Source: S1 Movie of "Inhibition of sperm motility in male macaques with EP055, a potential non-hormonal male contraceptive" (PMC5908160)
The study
The authors give male rhesus macaques (Macaca mulatta) a single intravenous infusion of EP055, a small organic compound designed to bind EPPIN, a protein on the sperm surface, as a candidate non-hormonal male contraceptive. They collect semen before and at several times after a low and, later, a high dose, measure the drug in plasma and semen, and examine the sperm.

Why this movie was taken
It is an example of sperm from one male, animal 28043, in a sample collected 28 hours after the high dose (125–130 mg/kg). A second movie shows sperm from the same male after a recovery period. Sperm were examined about 30 minutes after collection, to allow clot liquefaction; the methods describe spinning them down and resuspending them in TALP-HEPES medium with albumin at 37°C. No fluorescent marker is described. It is a single view that appears to be filmed off a monitor; the bar at the top ("100OLYMP", "PC140093.JPG", "1X") looks like display software. Frame interval, magnification and scale are not stated.

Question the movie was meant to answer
How do sperm from a treated male move, and how are they arranged in the field, at this time after the dose?

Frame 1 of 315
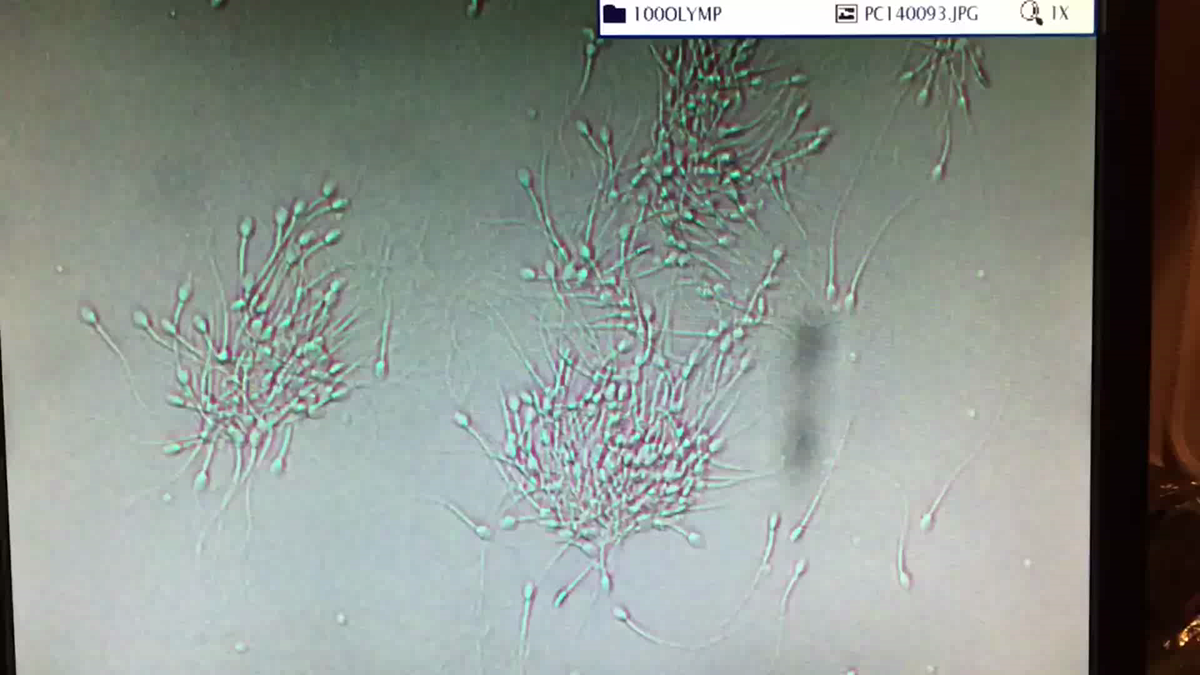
These are ejaculated rhesus sperm, each with a paddle-shaped head carrying the DNA, a thicker midpiece packed with mitochondria, and a long flagellum in which dynein, powered by ATP, slides microtubules to make the propelling beat. EPPIN sits on the sperm surface. From work on human sperm, semenogelin in the semen clot binds it and holds motility down, with lower internal pH and then calcium, until PSA digests the semenogelin (PMC3846889). EP055 was designed to take semenogelin's place on EPPIN, so the movie asks whether sperm exposed in the male's body can still swim 28 hours after dosing.

Many of the sperm are gathered into several dense clumps, while a smaller number lie singly between them. Around the margins many heads point outward with their flagella running inward, so contact there is probably along the tails. Other cells face the opposite way: below the left clump, tails hang freely outward from heads buried inside. The clumps are therefore probably held together by mixed head and tail contacts. Altered surfaces could cause this, but so could leftover clot protein, antibodies or pelleting during washing. One frame cannot show whether any flagellum is beating.

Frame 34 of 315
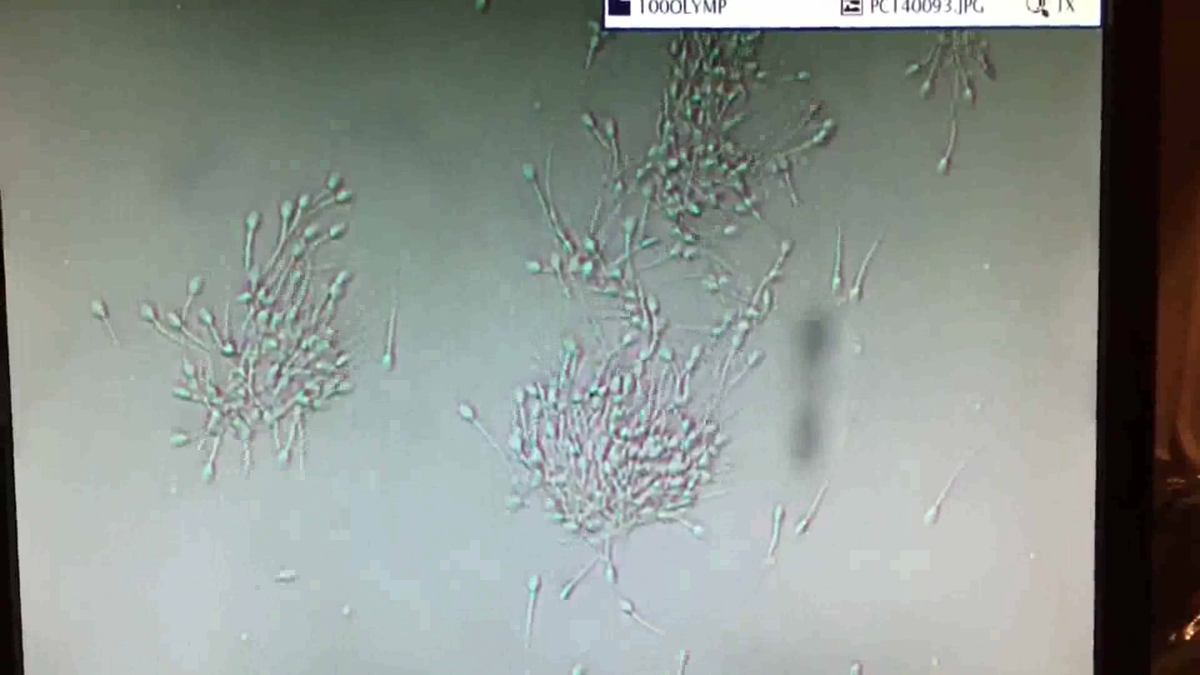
Most of these sperm are not travelling, but several free ones swim away at once. The short-tailed sperm beside the lower right-hand pair leaves within a few frames, and a small body, probably the same cell, runs outward past the lone sperm. A second, just inside the lone sperm, swims down and out of view. A third slides along the lower side of the large clump past its marginal heads and is lost there. Near the end another enters below the left clump, head leading and tail trailing, and heads for the large clump. These paths diverge past still neighbours, so dynein-driven beating explains them better than flow, and the medium supports motility.

The clumped heads and the remaining single sperm keep their places, yet this does not prove that their flagella are idle. A tail hanging out below the left clump changes its angle between glimpses, while the tails of the resting single sperm hold theirs. Some clumped cells are therefore probably beating while their heads are held. Truly still cells could be suppressed through EPPIN, dead or short of ATP.

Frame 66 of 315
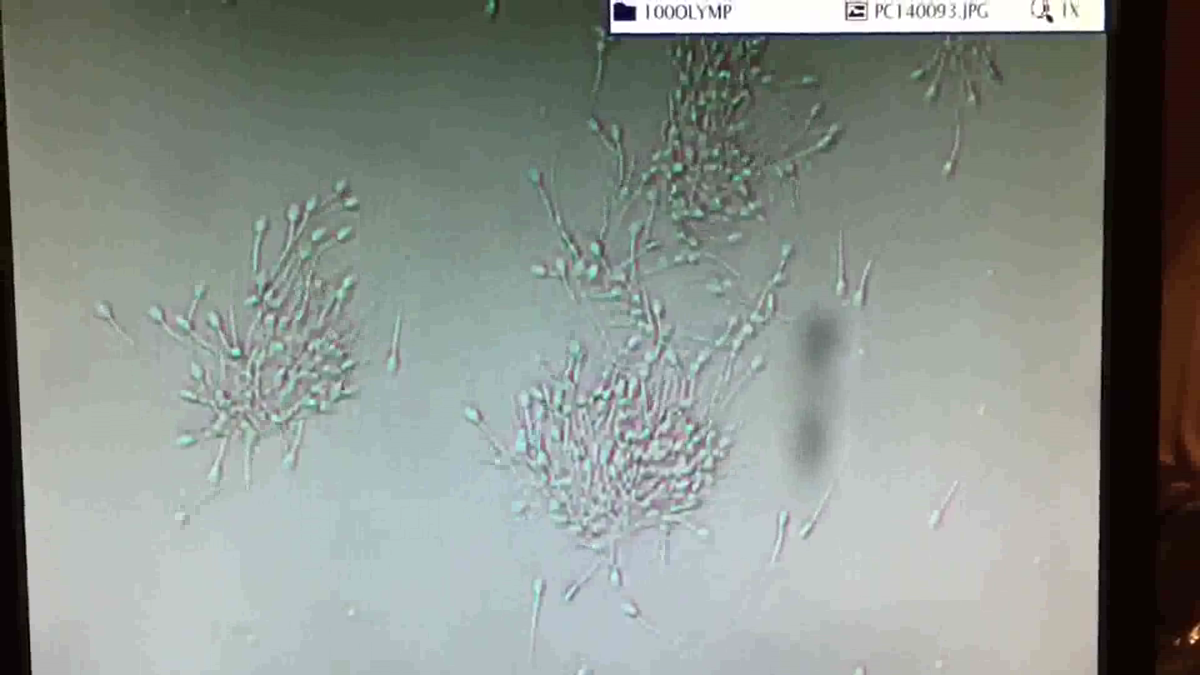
Two motile sperm swim into the large clump and stop there, so the clumps hold cells that are still able to swim. The one that entered below the left clump covers about 13 head lengths in ten frames, tail trailing, reaches the large clump's near margin, turns along it, and then rests with its head against the tail of an outlying marginal sperm. Its own tail lies at different angles while it stays. A second climbs from below, passes the single sperm with the curved tail, and pushes its head into the clump's underside, leaving its flagellum hanging free and pointing different ways at successive glimpses. Both probably keep beating while the head is held. Adhesive surfaces could do this, but so could simple trapping among packed cells.

Another sperm is lodged among the cells at the left clump's lower edge, then emerges below it and swims out by the end. Holding is therefore not always permanent. The other clumped heads and most single sperm keep their places, so the travelling cells remain a minority.

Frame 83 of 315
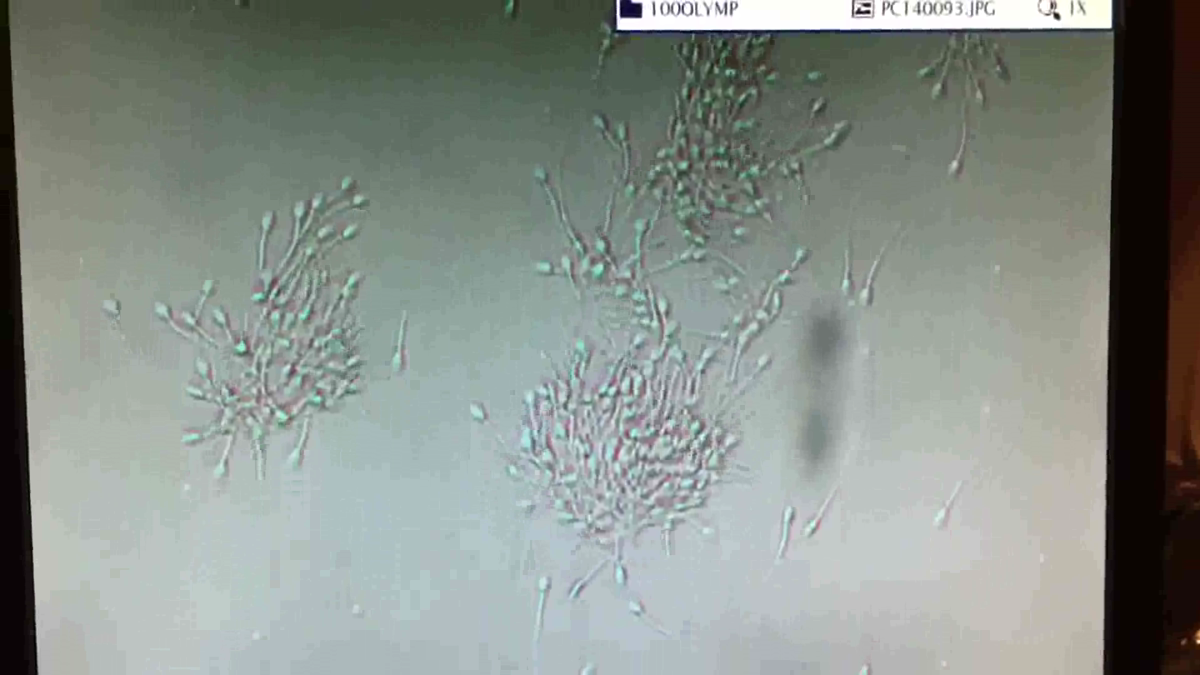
A few sperm travel, and others work in place at the clump margins. The sperm that emerged below the left clump swims down and away and leaves the view. Another enters from the opposite side, passes the lowest cell of the small tail-joined group without disturbing it, and heads toward the upper clump. They cross different regions past motionless neighbours, so their axonemes are probably beating with dynein supplied with ATP.

The sperm with its head in the large clump's underside stays there, and its free flagellum hangs at changing angles, so it is probably beating against a held head. The newcomer at the clump's near margin has edged a little further in.

The lone sperm at the right shows a different state. When its long tail is briefly resolved, it lies nearly straight with no travelling bend, and the head does not swing. Its dynein is probably inactive or too weakly active to bend the tail. EPPIN-mediated suppression could hold it there, but a dead or ATP-depleted cell would look the same. The tail's fading is compression, not movement.

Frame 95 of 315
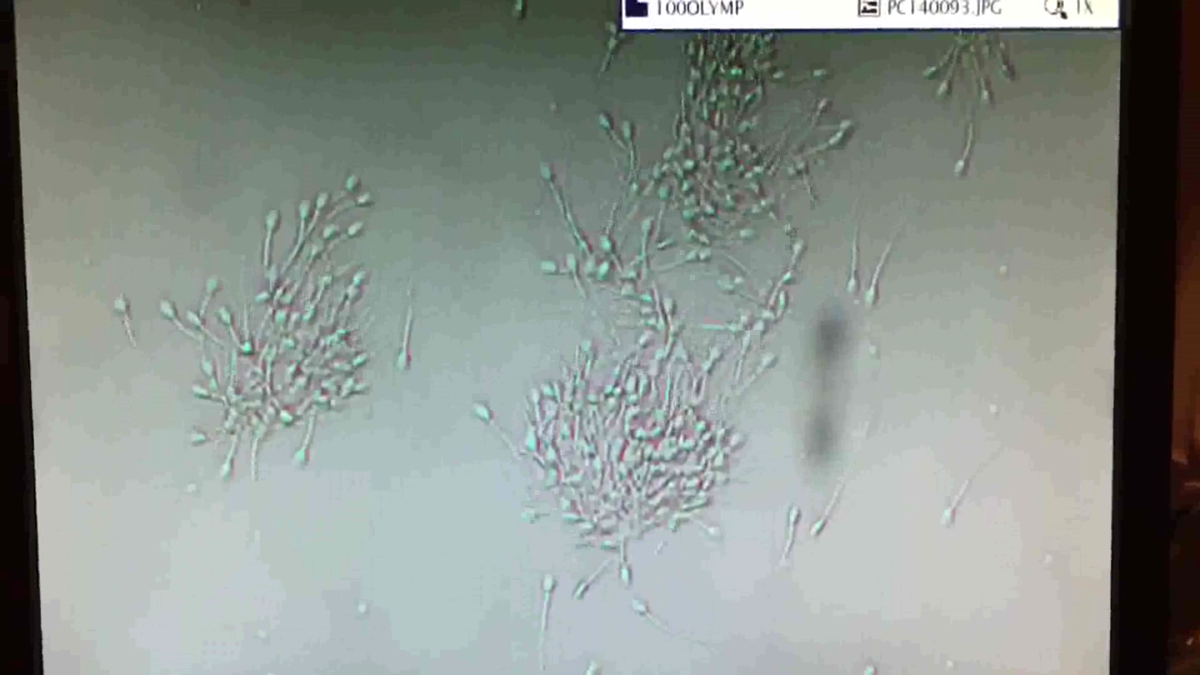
A motile sperm reaches the upper clump, while the resting majority does not change. The swimmer that passed the tail-joined group runs on to the upper clump's outer margin and, by the end, a head lies beside the row of marginal cells just below, probably the same sperm working along the edge. At the large clump's underside the held sperm still swings its free tail. The newcomer at that clump's near margin moves inward until it can no longer be told from the cells around it, so it has probably joined them.

The lone sperm at the right gives the best look yet at an idle flagellum. As its tail becomes better resolved, it holds the same shallow curve with no bend travelling along it, and the head does not swing. Its dynein is probably not producing coordinated sliding, though a tiny tremor at the faint tip could escape this video. The tail shows no obvious coil or break, so gross damage is a less likely cause. EPPIN-mediated suppression, death and lack of ATP all remain possible, and only a viability or ATP test would separate them.

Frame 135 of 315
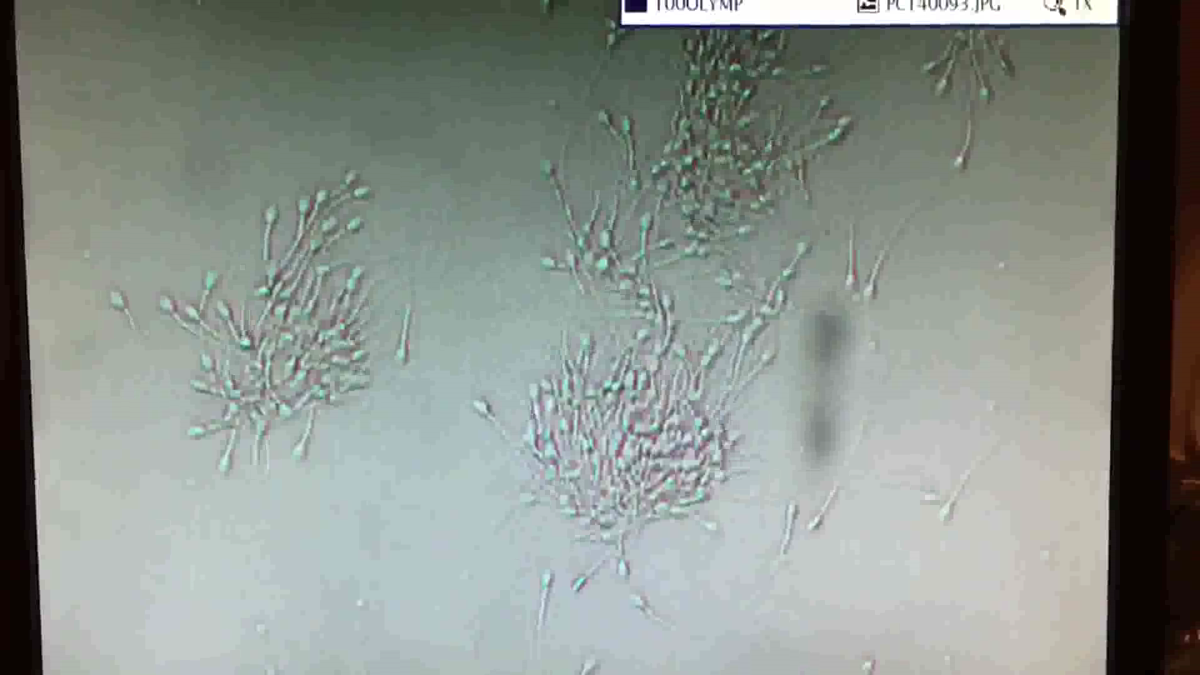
Sperm both leave and enter the clumps here, so holding is reversible for some cells. The sperm held at the large clump's underside disappears from its place after about 45 frames with its tail swinging; a free head appears just below and then moves out past the lower pair, so it has probably broken loose. A second comes down from the upper clump's margin, passes the upper pair and crosses the first among the single sperm; one then leaves downward and one outward past the lone sperm. A third appears between the marginal heads at the left clump's lower side and swims away. All probably beat by well-fuelled dynein, since their paths oppose one another.

One sperm also swims in from above and lodges in the small bunch beside the upper clump, where its tail stays upright and moving. At the upper clump's outer edge another tail appears, probably another arrival.

A last sperm, tail trailing toward the large clump, swims out past the lower pair and stops beside the lone sperm, whose tail keeps its shallow curve. The two share the medium, so the difference probably lies in the cells.

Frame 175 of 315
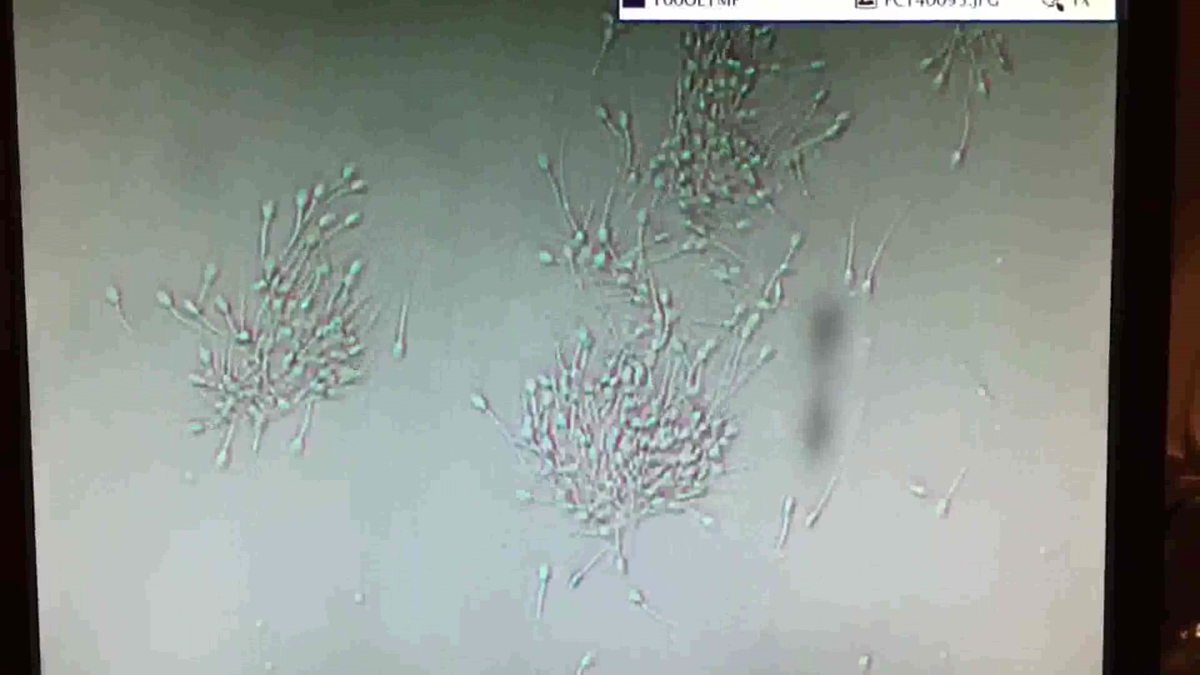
A motile sperm reaches the left clump, and another stops against an idle cell. The first enters from the outer edge with its long tail trailing, passes close by the outlying single sperm and noses in between the marginal heads on the clump's lower outer side. Its head is visible there for a few frames and then cannot be separated from its neighbours, so it may have been held, passed beneath or left focus. The marginal heads do not move aside as it arrives, which argues against a current; dynein is probably driving its flagellum.

The sperm that swam up to the lone one at the right presses its head against that cell's head, its own tail turning to different angles, and later backs off by about a head length. It has evidently lost forward progress but is probably still beating, perhaps after sticking briefly to the other head. The lone sperm keeps its place and posture. Near the end a new swimmer appears beyond the upper pair and runs outward and down.

The tail hanging below the left clump still swings, while most heads show no sign of moving.

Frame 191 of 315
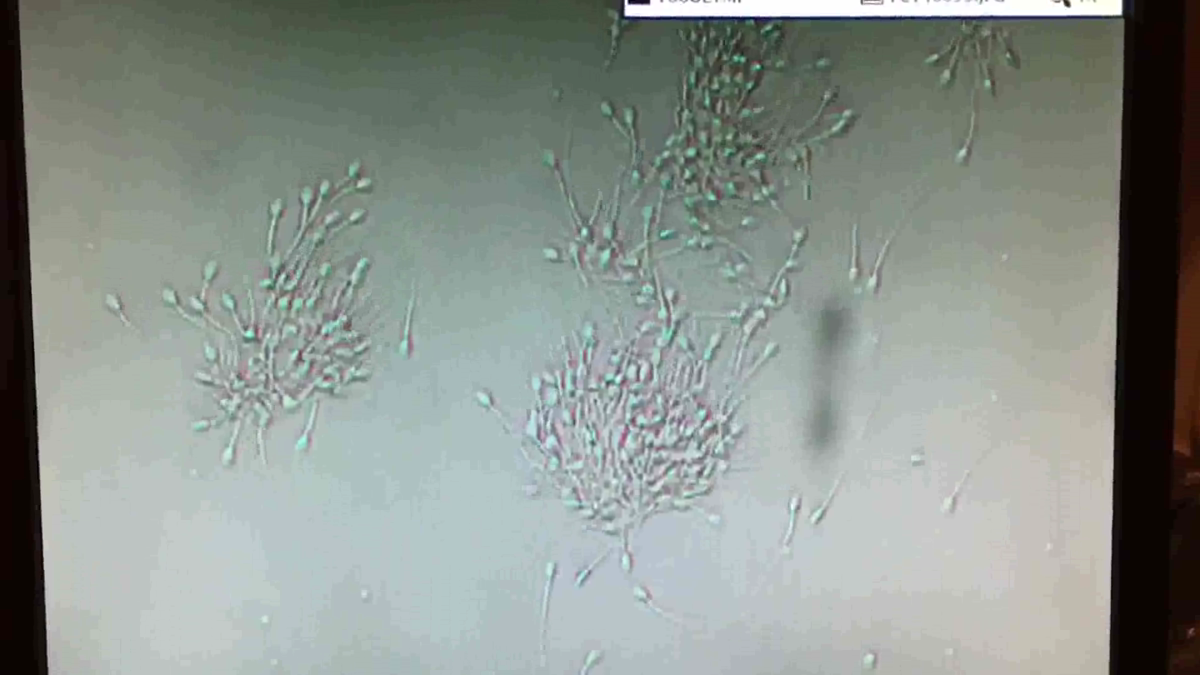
Vigorous, weak and idle sperm lie side by side at the right. The sperm that came from beyond the upper pair runs steadily outward past the lone sperm, covering about nine head lengths in six frames, and is lost near the edge of the view. That pace suggests a regular beat with well-fuelled dynein.

The sperm that had stopped against the lone cell now edges away from it by a head length or two and changes its orientation. It swam here under its own power earlier, so its axoneme is probably still active but bending too weakly or irregularly to carry it far; drift could add to this slow shift. Motility may therefore be graded, and a cell may lose progression within minutes or less rather than start out idle.

The lone sperm's tail again resolves into the same shallow curve. The clumped heads keep their places, but the tail hanging below the left clump and that of a sperm beside the upper clump still change angle, so still heads do not mean that every attached flagellum is idle.

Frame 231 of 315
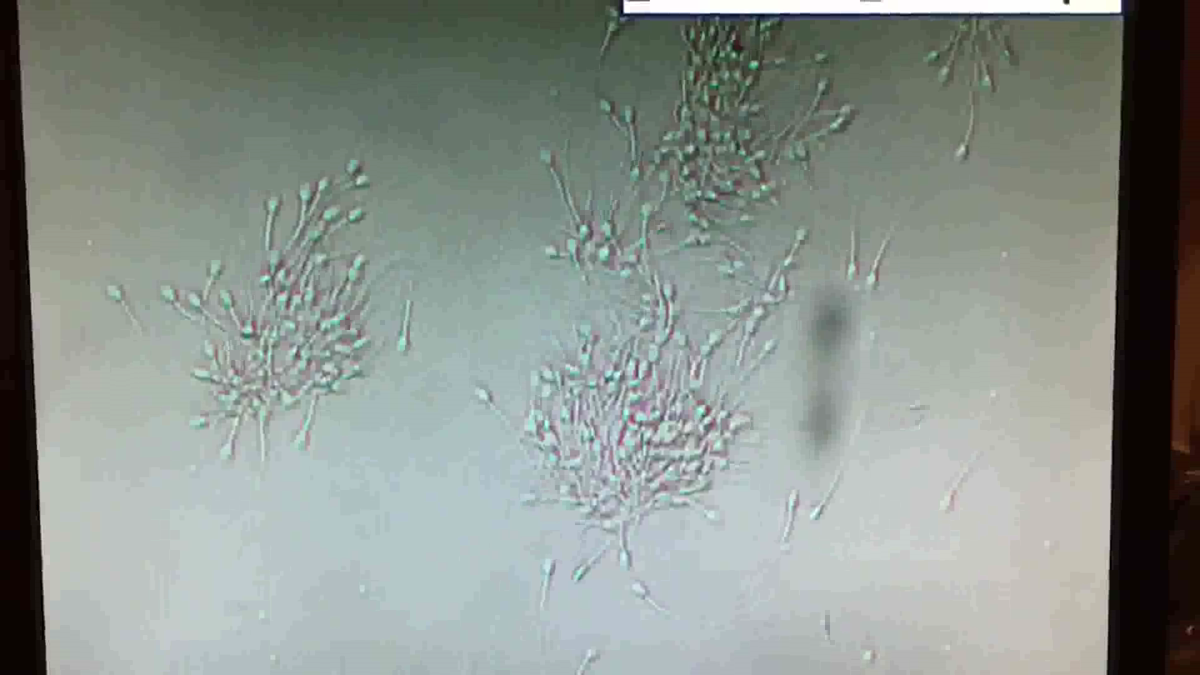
Two sperm swim vigorously here while the majority stays in place. One enters at the far right, head leading and tail trailing, and runs almost straight down past the lone sperm at a fairly even pace before leaving the view. The other appears near the lone sperm and travels the opposite way, past the lower pair to the large clump's outer margin, where it is lost among the marginal heads. It may have been caught there, as others were. Opposing paths point to regular flagellar beats with dynein well supplied with ATP, so EP055 exposure has not blocked progressive motility in every cell.

The slow sperm that once touched the lone cell creeps a further head length or two away from it. It shows a clear head and tail at times, with the tail pointing back toward the large clump. A weak or irregular beat would fit and supports graded motility, though drift may contribute.

The lone sperm again shows an unbending tail. The tail below the left clump and one beside the upper clump still take new angles, so some attached cells probably beat without travelling.

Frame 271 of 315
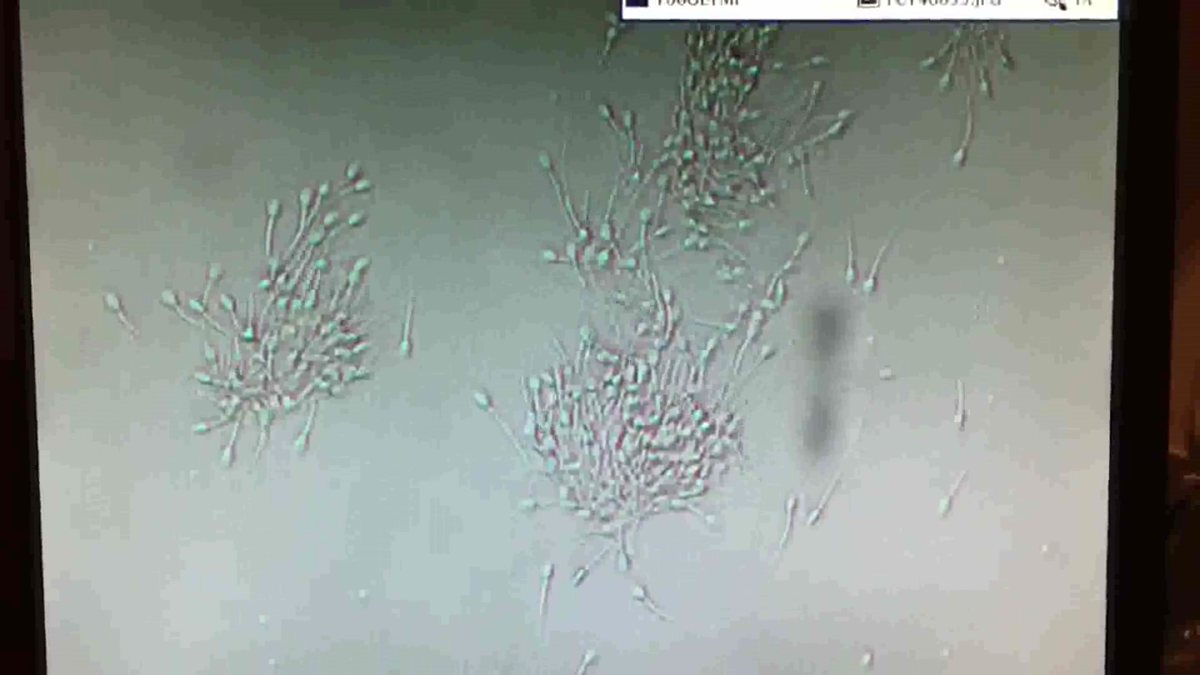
The large clump takes in another motile sperm, while a second swimmer crosses the open region. The first climbs from the lower edge, passes the lower pair and reaches the clump's outer margin within about ten frames. Its head goes in among the marginal cells, and its flagellum then stays outside, at changing angles, to the end of the interval. It is probably still beating with the head held, so lack of power is not what keeps it in the clump. Sticky surfaces or entanglement could.

The second appears beside the tail-joined group and swims down, tail trailing, until it lies just above the lone sperm. Its even, nearly straight path suggests a regular beat.

The slow sperm drifts a few head lengths toward the large clump, its tail visible at times, then hardly advances. A weak beat or passive drift would both fit.

The tail below the left clump keeps changing angle, as it has throughout, whereas the lone sperm and the pairs hold theirs. Most heads show no sign of recovery or release.

